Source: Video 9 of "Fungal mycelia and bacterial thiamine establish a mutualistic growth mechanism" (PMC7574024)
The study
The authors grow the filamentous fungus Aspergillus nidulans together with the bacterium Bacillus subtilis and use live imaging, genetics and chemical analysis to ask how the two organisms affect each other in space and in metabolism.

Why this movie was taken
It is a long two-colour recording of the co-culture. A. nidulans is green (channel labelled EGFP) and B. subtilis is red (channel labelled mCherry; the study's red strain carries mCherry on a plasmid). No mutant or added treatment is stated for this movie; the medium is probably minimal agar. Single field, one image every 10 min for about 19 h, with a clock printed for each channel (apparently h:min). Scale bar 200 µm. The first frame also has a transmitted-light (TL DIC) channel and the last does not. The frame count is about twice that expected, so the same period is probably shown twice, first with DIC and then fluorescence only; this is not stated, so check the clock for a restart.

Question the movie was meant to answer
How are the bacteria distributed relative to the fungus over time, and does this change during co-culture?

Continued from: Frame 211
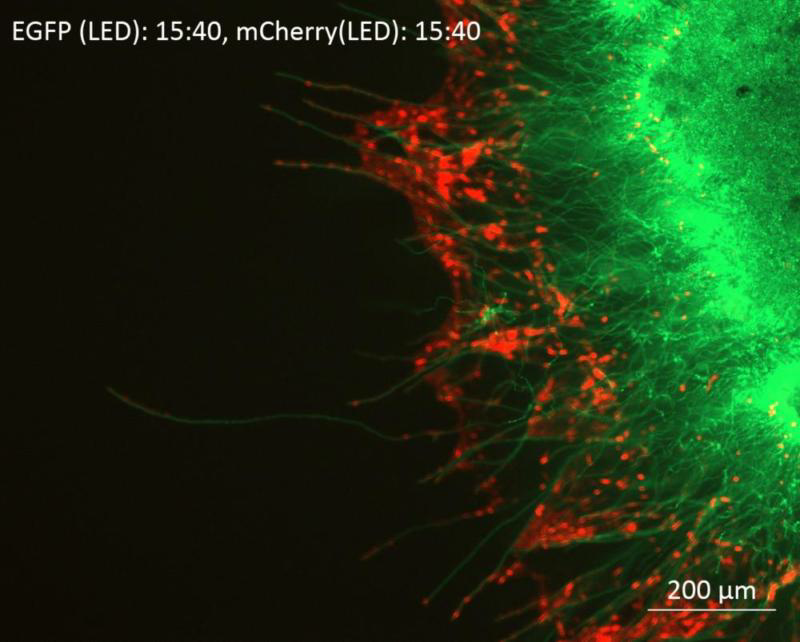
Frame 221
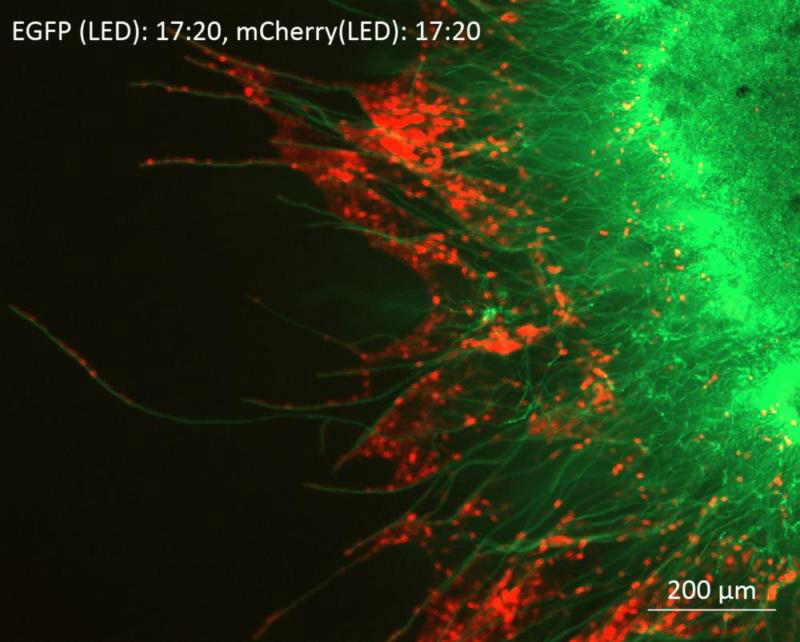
*B. subtilis* redistributes within the advancing film faster than division alone could explain. In the upper lobe, the dense group seen at 15:40 remains, while a second one packs together nearer the front: its densest part roughly triples between 16:00 and 16:50 and grows further by 17:20, so these are two gatherings. Swimming or flow into a shrinking film pocket would fit: by 17:20 a nearly clear strip holding hyphae separates the second group from a sheet whose front has advanced about 140 µm.

Several hyphal tips gain roughly 200 µm (about 2 µm per minute). On the long germling arm, foci occupy mainly the outer stretch, including newly grown hypha, while the middle remains clear. Some advance with the tip, but from about 17:10 two hold their places as the tip moves on. Bacteria therefore probably travel in liquid near the extending tip, and some are left behind it.

The bay advances only about 40 µm and its bacterial rim thins, perhaps draining into neighbouring lobes. On the lower flank, pointed sheets move outward, leaving sparse cells behind, yet the cluster beside the small germling group stays put.

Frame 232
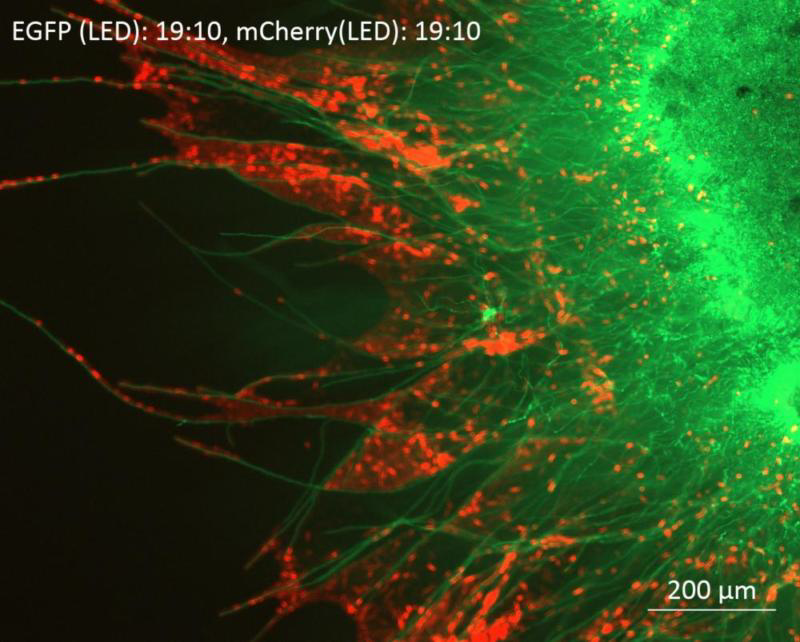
*B. subtilis* now sits largely in liquid strung between hyphae, and the way hyphae meet decides where that liquid goes. In the upper mycelium, the sheet stretches nearly 180 µm outward into a spindle bounded by hyphae, while the strip beside it stays clear. The dense cluster behind it shrinks steadily after 17:20, losing about two fifths of its densest area as foci line up along hyphae, fitting swimming or flow.

Beside the germling arm, the order of events supports liquid transfer: the neighbouring lobe enlarges until about 18:10 and loses area by 18:40; a sheet then appears between the converging hyphae by 18:50 and fills their gap by 19:00. The arm's inner stretch is thereby populated sideways, not only along its length.

The hypha crossing the bay tempers my view that bacteria travel with extending tips: it carried a focus near its tip at 17:20, but its outer 200 µm now lacks distinct foci. It has probably outgrown its wet film, though dim cells may remain.

Bacteria also fill in behind the front: foci in the older mycelium rise from about 55 to 75, crowding the EGFP-bright margin, while the old inoculum interior shows very few.

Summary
*A. nidulans* lays down hyphae that reshape a thin liquid film, and *B. subtilis* spreads within that film. Conidia rest at first, send out germ tubes from about 3–5 h, and form hyphae that later extend at 1–2 µm per minute. EGFP becomes strongest along the old inoculum margin, probably where cells reach fresh agar and make most protein. A few mCherry foci appear within the first hour on open agar, before any hyphae. By 8:40 bacteria line an arc, probably a film edge, and stay behind it until about 11:00. Hyphae then reach and cross the arc. Bacteria reach the outlying germling cluster by 11:10, within about 20 minutes of its hypha touching the arc, and by about 12:10 the lower edge is scalloped, with points along hyphae. After 13:30 bacteria advance as sheets between hyphae. Foci sit at some single tips by 13:50, and files run along single hyphae by about 15:40. By 19:10 they reach several leading hyphae. Division and mCherry accumulation raise the signal, while the fast shifts require swimming or liquid flow. The film itself is inferred; in another pair, *Pseudomonas* on *Pythium* hyphae, bacteria were seen only inside liquid films and were denser at the film perimeter [PMC13637486].

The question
The bacterial distribution does change. *B. subtilis* starts scattered, gathers in an arc ahead of most hyphae (8:40–11:00), and then follows the hyphae outward. At 11:50 and 12:40 it forms a band around the young mycelium while the long germling arm is bare. By 19:10 it concentrates between and along outer hyphae, and smaller foci also crowd the EGFP-bright margin, having more than doubled there since 15:20. Few appear over the inoculum mass, where bright EGFP could hide dim cells. The movie answers clearly where detectable bacteria are, but only partly why. This is one field at ten-minute intervals, which cannot separate swimming from flow. The study's other recordings help. Without flagella, the bacteria mostly stay as clumps near the inoculum while hyphae leave them behind, though some drift along hyphae. Without the fungus, they grow in place into chains and then a continuous, smooth-edged sheet. In a seconds-long recording, mCherry cells move along a hypha and pack behind its tip. Together these favour swimming in hypha-held liquid, with flow contributing. Metabolic exchange is not shown. The second half replays the same culture, so it is not a replicate.

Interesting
1. Bacterial sheets move as units. A strip advances 60–70 µm by 15:40 and leaves clear agar behind, and a sheet appears beside the germling arm by 18:50 after the neighbouring lobe loses area (18:10–18:40). Converging hyphae may pull liquid by capillarity. Fairly confident; add inert beads and surfactin-deficient bacteria, and image every second.

2. Hyphae differ as routes. The germling arm is bare until 14:20, then gains bacteria first at its tip, which travel with it and leave the middle clear; the hypha crossing the bay has few foci and none distinct on its outer 200 µm at 19:10. Wetness, wall hydrophobicity or leaked nutrients could differ. Moderately confident about the difference, unsure of the cause; dye the liquid, and compare hydrophobin and chemotaxis mutants.

3. Some bacteria stay fixed while others move, such as the row of three from the first hour. The bacterium alone also shows compact bright cells that neither move nor divide, so the fungus need not cause this state. They may be non-growing, matrix-making, or simply stranded outside the film. Uncertain; use growth, motility and matrix reporters, then rewet the surface.

